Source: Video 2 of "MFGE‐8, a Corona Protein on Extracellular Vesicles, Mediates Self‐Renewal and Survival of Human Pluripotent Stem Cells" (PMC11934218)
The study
The authors grow human pluripotent stem cells without feeder cells or serum and test what the secreted glycoprotein MFGE-8 and extracellular vesicles do in these cultures.

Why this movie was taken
It belongs to a set of three 48 h films of the human embryonic stem cell line BG01 in mTeSR1 medium on Matrigel: untreated, with 5 µg/ml normal mouse IgG (antibody control), or with 5 µg/ml of an antibody that neutralizes MFGE-8. File order suggests the IgG control, but the other two conditions cannot be excluded. Single-panel bright-field (grey) images from a JuLI Br live-cell imager; no fluorescent marker. The film has 474 frames over a stated 48 h, so roughly 6 min per frame if evenly spaced. No clock or scale bar is printed.

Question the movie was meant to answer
How do the number, shape and survival of the cells and their colonies behave over 48 h in this condition?

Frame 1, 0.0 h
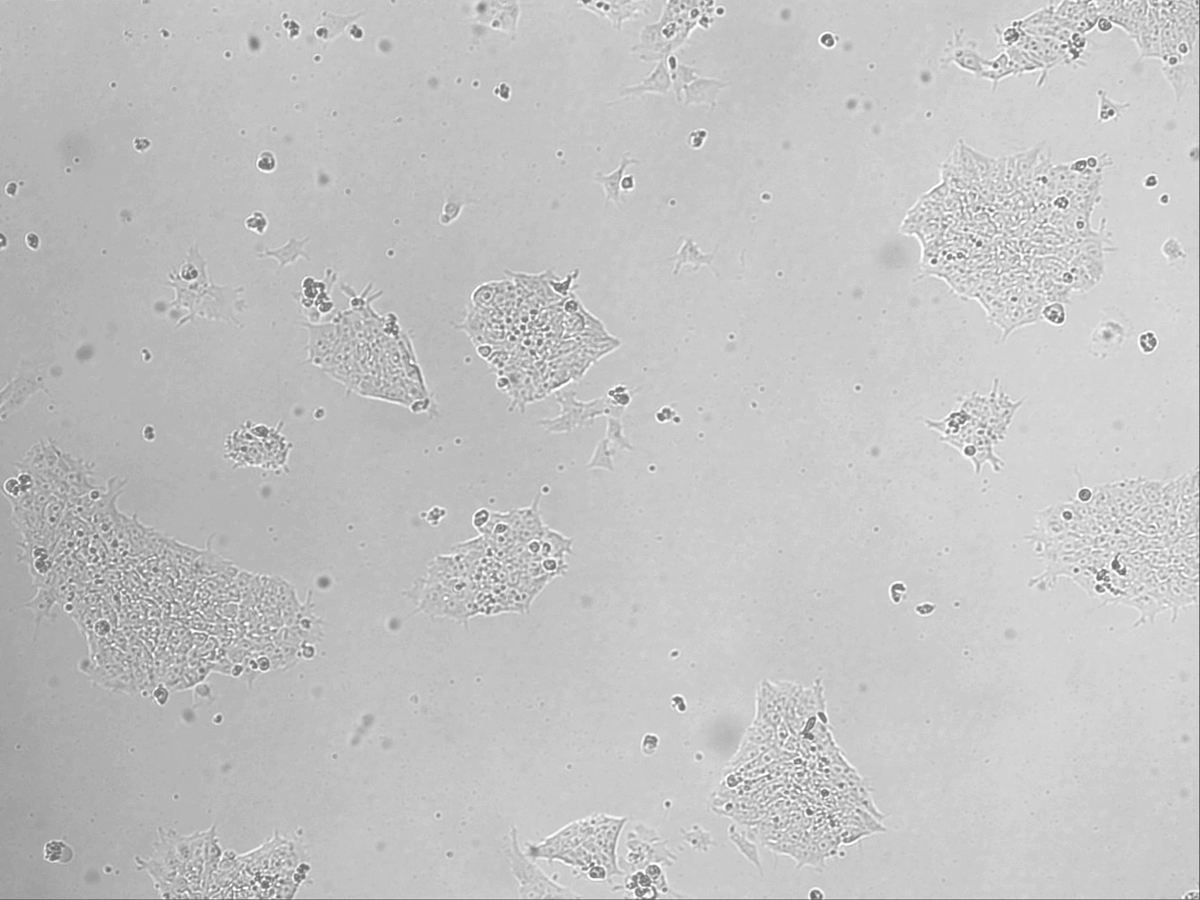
These human embryonic stem cells (BG01) live as flat epithelial islands: E-cadherin junctions hold neighbours together, while integrins grip the laminin-rich Matrigel. In other work, such contacts, together with the FGF2 and TGFβ-family signals in mTeSR1, sustain survival and pluripotency, and dissociated single cells die readily because actomyosin becomes overactive. MFGE-8, a secreted glycoprotein, binds αv integrins through its RGD motif and phosphatidylserine on dying cells and vesicles, so it could bear on both adhesion and the handling of dead cells. The film asks how colonies grow and survive over 48 h; this is probably the IgG control, but the condition is not certain.

At the start the cells have already attached and spread, probably after being passaged as clumps. About a dozen islands of very different size share a mostly empty substrate. Cells inside the larger ones are tightly packed, whereas edge cells extend spiky protrusions and tapered corners that suggest active traction on the matrix. A few isolated cells are thin and star-shaped, and one small cluster is still compact. Rounded, dark, often lobed bodies lie on colonies and between them; many look like apoptotic cells, though some smooth round ones could be mitotic or unattached, which only later frames can settle.

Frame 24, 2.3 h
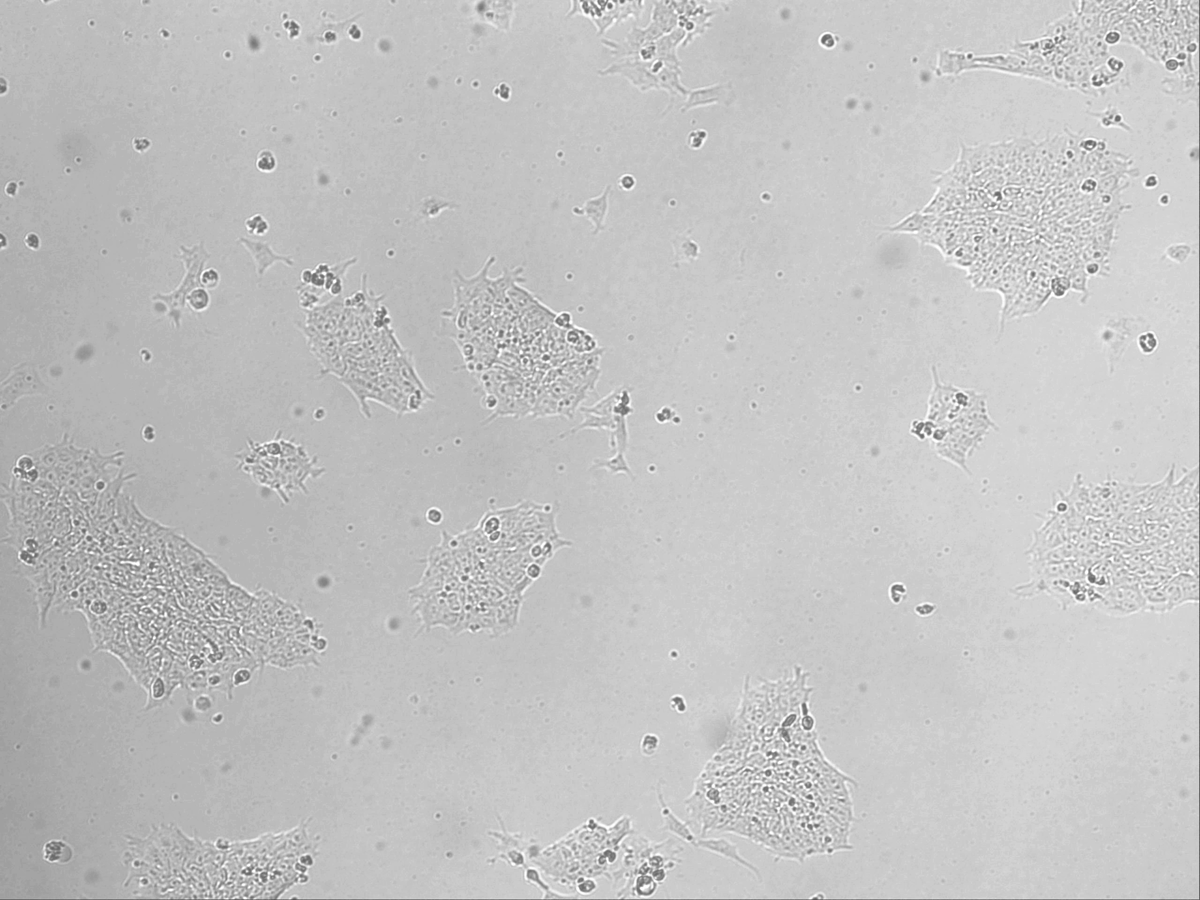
The colonies are remodelling and crawling more than growing. Edge cells repeatedly extend, grip and release the Matrigel while the interiors stay cohesive, probably through Rac-driven protrusion and actomyosin contraction coupled across E-cadherin junctions. The large upper-right colony draws out a tapered edge cell over about 0.8 to 1.9 h, and its neighbour above sends out a long process. The small island below them pulls in its spikes, rounds its outline, then extends new ones. The lower colony loses its sharp trailing corner as its opposite margin advances, so it shifts with little obvious gain in area. The compact cluster remains compact but grows spikier.

Most dark, lobed bodies on bare matrix have neither moved nor spread, which favours dead cells stuck to it over cells still attaching. Those on the small island shift to its edge, probably carried by movement of the living cells; no engulfment is evident. One isolated star-shaped cell has shrunk, but its death is not established.

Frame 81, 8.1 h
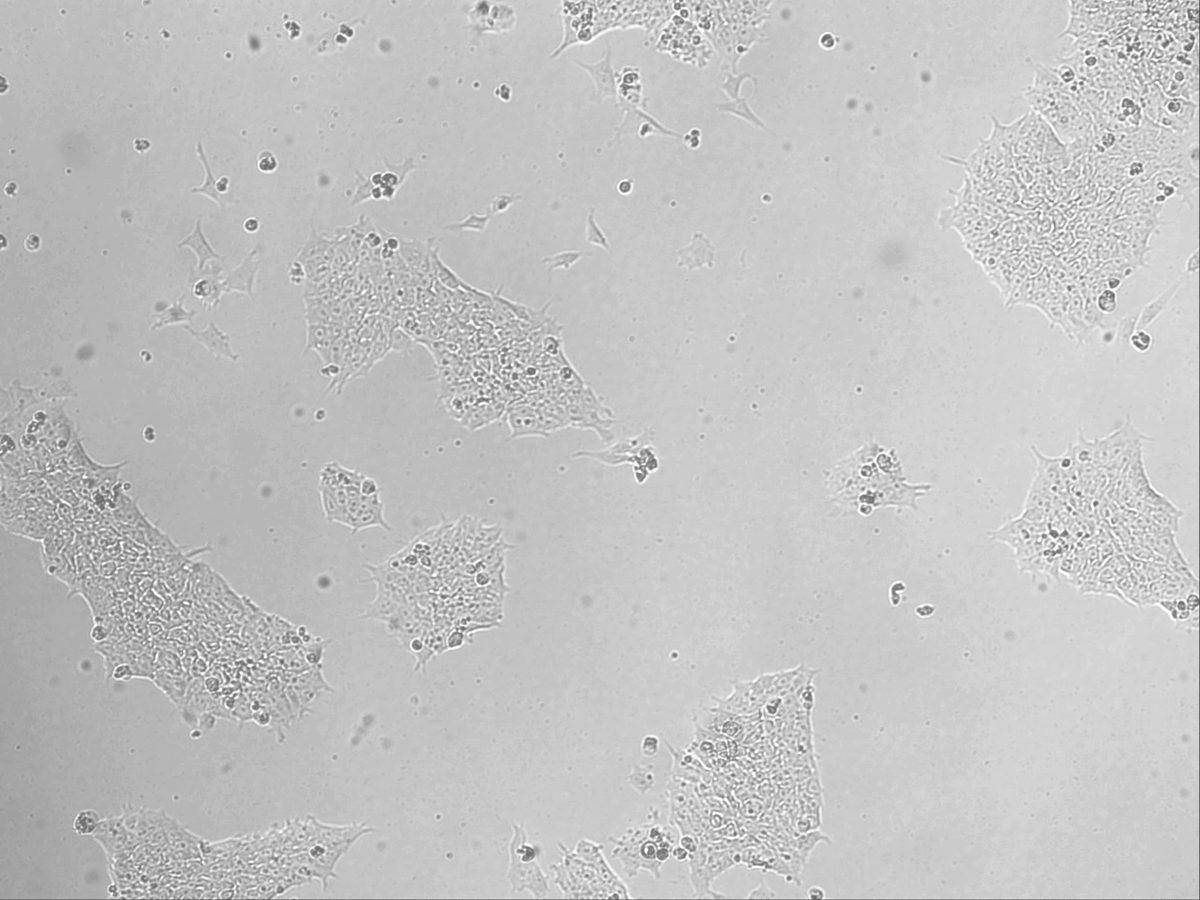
The colonies are now joining as well as crawling, so fewer islands no longer has to mean lost cells. The two upper-left islands touch at about 6 h, first through a narrow bridge, which widens into a continuous sheet by 8.1 h with only a notch beneath it. The large right-hand colony meets its upper neighbour at about 6 to 7 h and keeps a partial cleft. Probably edge protrusions meet, E-cadherin junctions form, and actomyosin tension then draws the gap closed. The left compact cluster has flattened into a small, smooth-edged island, so its adhesion to Matrigel has strengthened.

Single cells are also dividing. Just above the upper-left colony, a spread cell rounds into a smooth sphere at about 6.7 h, is two small cells by 7.3 h, and both have spread by 7.9 h: mitotic rounding, cytokinesis and re-adhesion. A neighbour that was round at about 4.9 h respreads and parts into two cells by 7.9 h, so it probably divided too.

The small right-hand island crawls away from its start, still carrying its dark bodies, whereas most bodies on bare matrix stay put, supporting the dead-cell reading. One cell carrying a dark cluster separates from the upper-left colony. Engulfment is still not visible. Colonies cover about 27% of the field, up from 22%, but inside them spreading and division cannot be separated.

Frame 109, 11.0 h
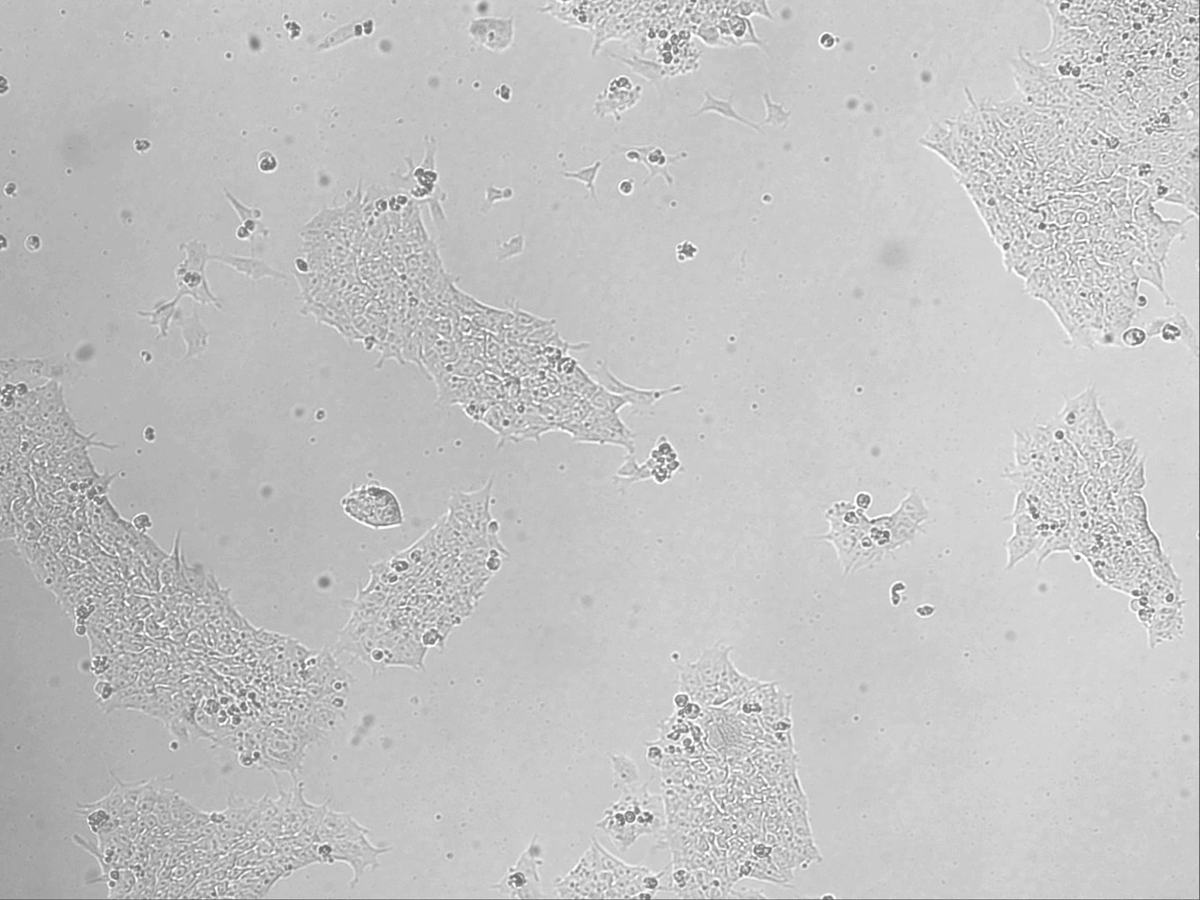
The cells are balancing cohesion against grip on the matrix, and one isolated cell appears to lose that contest. Below the upper-right colony's left side, a lone, flat, spiky cell shrinks in place at about 10 h and is a dark, lobed body by 11 h. This shrinkage and blebbing is probably apoptosis, fitting the known vulnerability of hESCs without neighbours, and it shows how such bodies can arise here. Other single cells still crawl.

The small left island contracts from a flat sheet into a compact, smooth-edged lens, so its earlier spreading was reversible; actomyosin tension, probably, now outweighs adhesion. The merged upper-left colony fills in its notch, and the upper-right colony's cleft largely closes, as expected if junctions and cortical tension consolidate the joins. The lower right-hand colony narrows instead, pulling in its outer margin. The long left colony and its oval neighbour almost meet. Despite such local retractions, colonies now cover about 32% of the field, roughly half as much again as at the start, with interiors just as tightly packed. Added cells, by division or by entry from outside the field, are therefore likelier than flattening alone, though cells are not counted. Engulfment is not evident.

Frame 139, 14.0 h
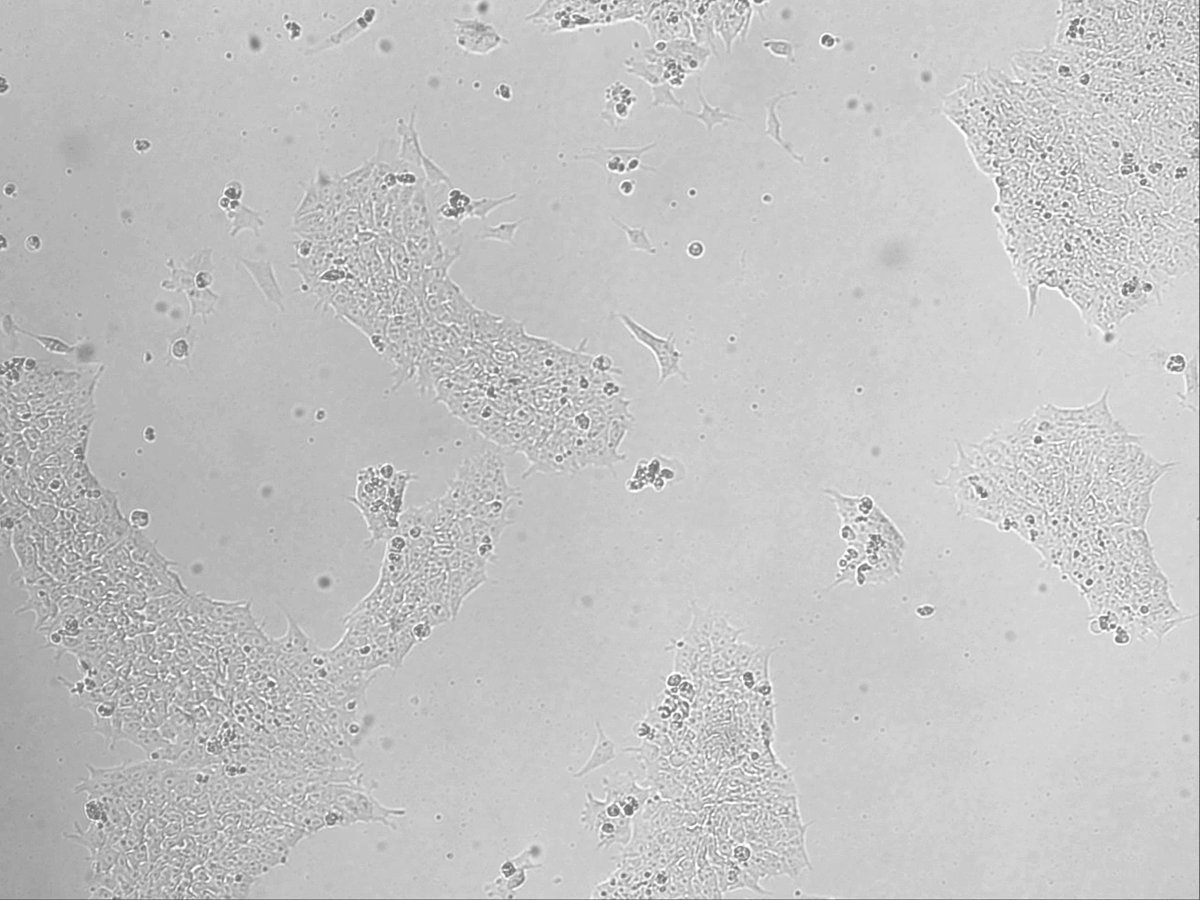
The colonies are now linking into a larger sheet while their margins keep alternating between protrusion and retraction. On the left, the oval colony's tapered corner bridges to the long colony at about 12 to 12.5 h, and the bottom colony joins by 14 h, probably through new E-cadherin contacts. The compact lens turns knobbly, carrying many dark bodies, from about 12.5 h, then meets the oval colony by 14 h. Some of its cells may be dying, so the smooth contraction noted earlier perhaps preceded damage.

The lower right-hand colony reverses its narrowing and fans out, while its upper neighbour fills its cleft but withdraws its lower tip. Spreading therefore still confounds any estimate of growth. An edge cell leaves the upper-left colony's tip at about 12 h and crawls alone, so separation need not mean prompt death.

The small island contracts around its dark bodies and reaches a free one at about 13.5 h, probably picking it up on its surface; engulfment is not shown.

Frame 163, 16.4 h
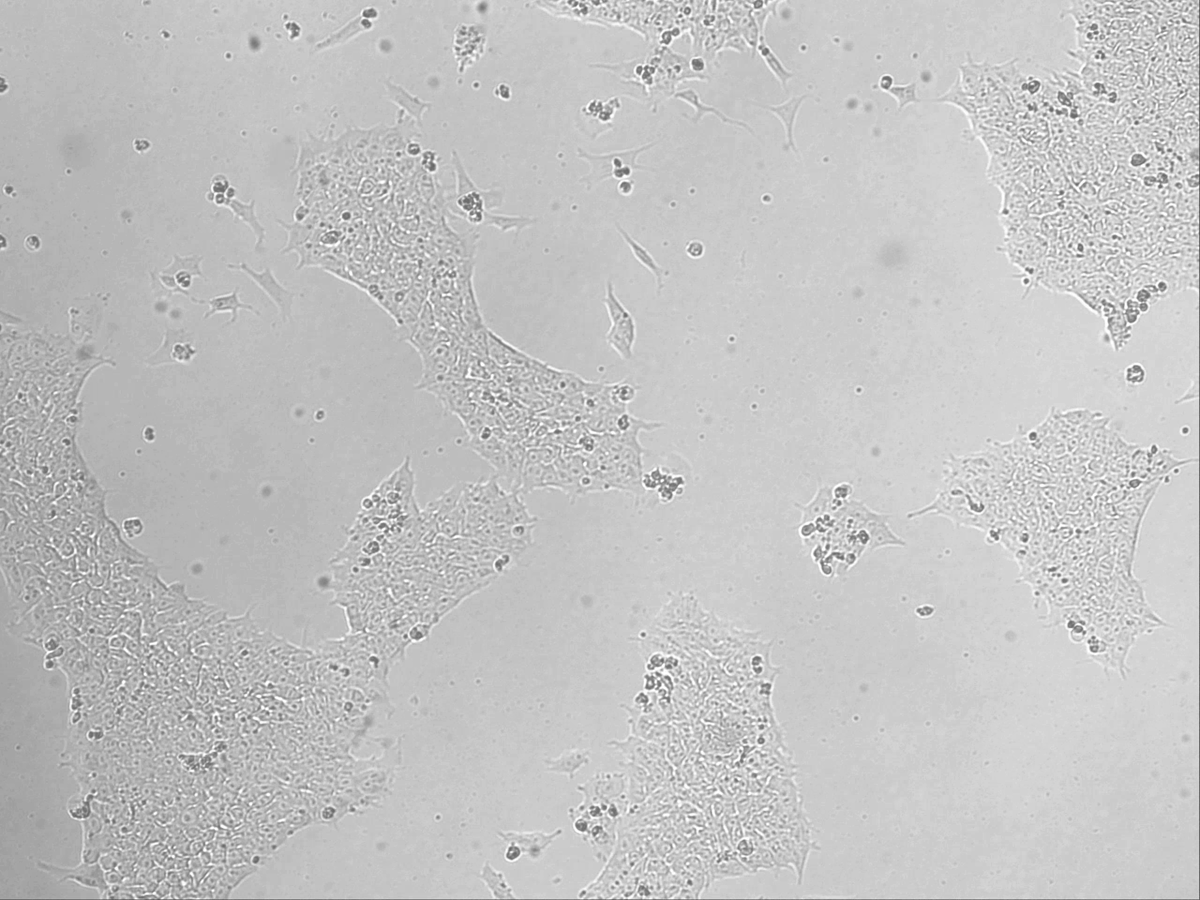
The living cells are consolidating their joins and spreading again after contraction. The knobbly lens flattens from about 14.8 h and becomes part of the oval colony, still studded with dark bodies. Its earlier knobbliness was therefore not a sign that the whole cluster was dying. The seam between the long left and bottom colonies also fades, and the oval colony now appears to touch the upper-left colony at one corner.

The upper-left and lower right-hand colonies develop smooth, inward-curving margins between anchored corners, probably actomyosin cables pulling against integrin grip. The small island crawls toward the oval colony while extending a flat process back toward the right-hand colony, without contact.

Below the upper-right colony, a very thin, flat cell carries a dark, lobed body with it as it crawls past the colony's lower tip. The pair moves steadily without joining the colony, which suggests tethering to the cell surface, not engulfment. At the tip itself, living-looking tissue at 15.8 h turns granular and lobed by 16.4 h, and dark bodies line its flank. Cells there are probably blebbing in place; transport may add bodies, and whether these cells die is still open.

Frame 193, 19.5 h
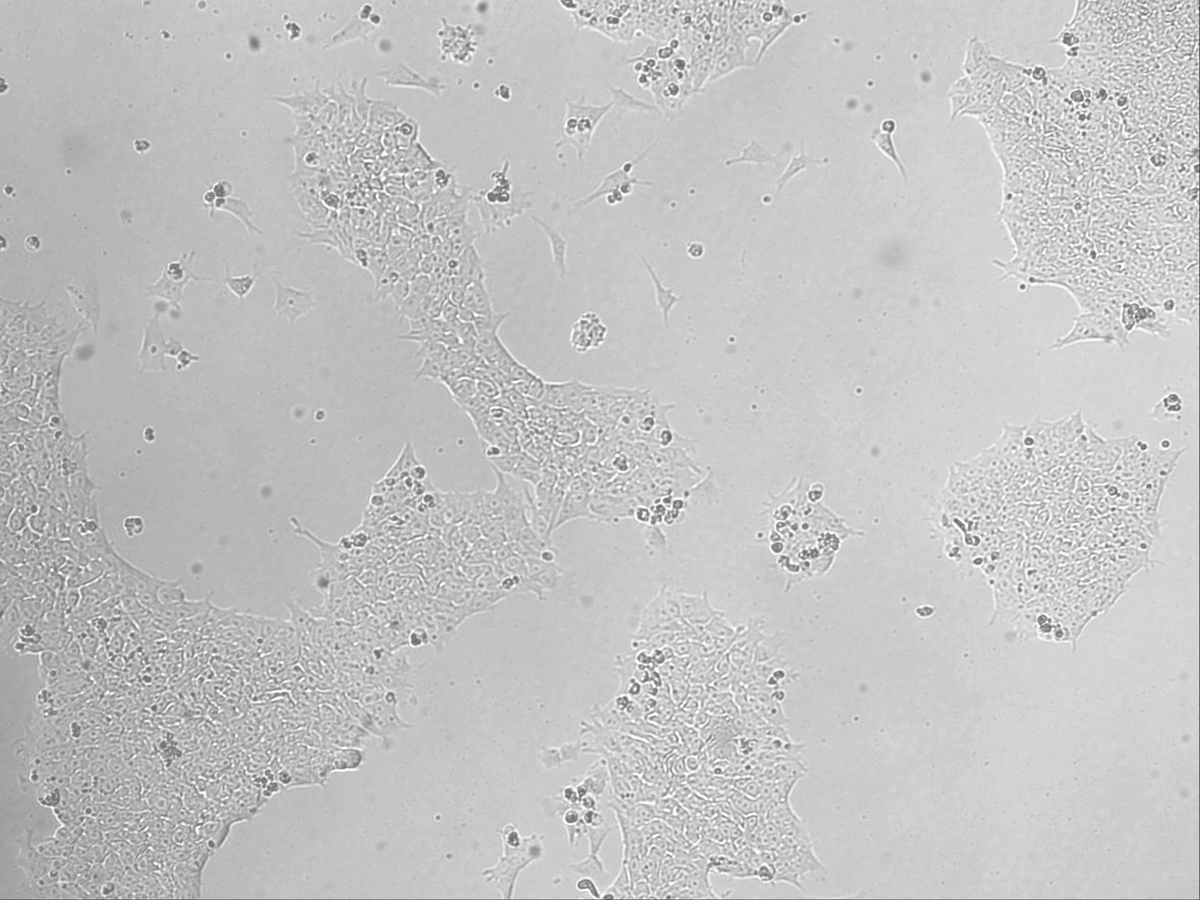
The colonies keep reshaping by local grip and release, while an isolated cell divides and then blebs. Between the upper-left and upper-right colonies, a flat, elongated cell rounds into a smooth sphere by 18.3 h and is pinched into two equal lobes by 18.9 h, the shape of cytokinesis. By 19.5 h the pair is a cluster covered in small lobes. The daughters are probably blebbing: in other work hESCs show both reversible, myosin-driven blebbing and apoptotic blebbing (PMC6414319), and daughters often die after division (PMC4110749). Their fate is open.

At the upper-right colony's lower tip, flat protrusions fan out from about 18 h beside the gathered dark bodies, so that gathering did not mean the whole tip was dying. Just below, the flat cell still carries its lobed body and turns back toward the field's edge, so a dark body that moves need not be alive itself.

The lower right-hand colony withdraws its pointed process and rounds up, probably as cortical tension exceeds corner adhesion. The small island retracts its facing process and crawls away, losing the chance to join. The oval and upper-left colonies broaden their contact. Engulfment is not seen.

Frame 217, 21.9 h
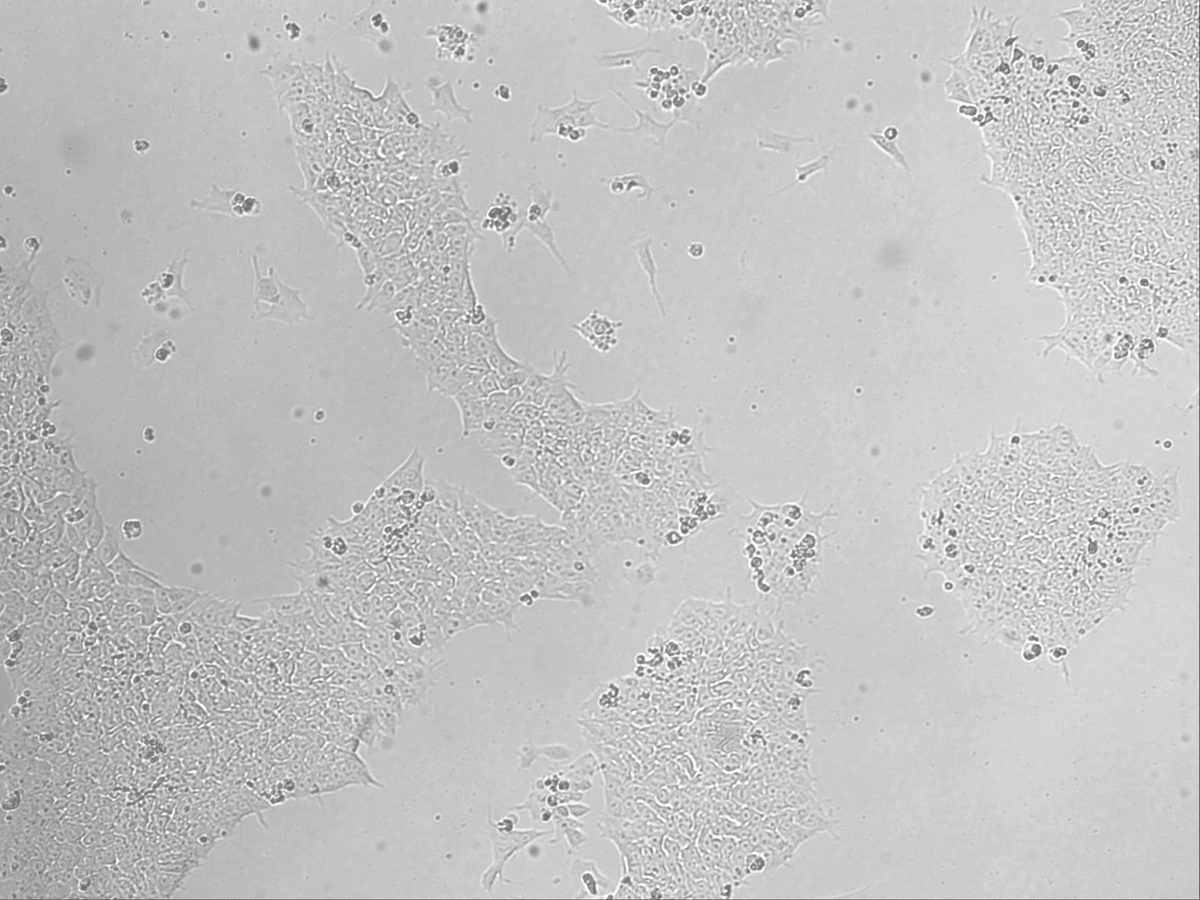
The colonies are moving their living sheets while shedding, carrying and gathering dead-looking bodies. At the top, the central colony retracts and leaves a packed cluster of dark bodies behind. Living cells therefore probably broke weak contacts with it through junction loss and contraction, with no sign of engulfment. The upper-right colony's upper corner accumulates dark, angular bodies, most clearly by 21.5 h. Local death or sweeping by moving neighbours could explain this, but the surrounding sheet stays intact.

The left sheet spreads outward into bare matrix, and the oval colony withdraws its long process while broadening its bridge to the upper-left colony. The small island, having left the right-hand colony, crawls to the brink of touching the upper-left one. Two single cells further left come together, perhaps starting a survival-promoting contact.

The divided, blebbing pair on bare matrix between the upper colonies neither moves nor respreads. It keeps its full size and its many small lobes instead of condensing into a few dark bodies, so persistent blebbing fits at least as well as apoptosis. Living sheets now cover about 45% of the field, twice the starting area, with no visible loosening of their interiors.

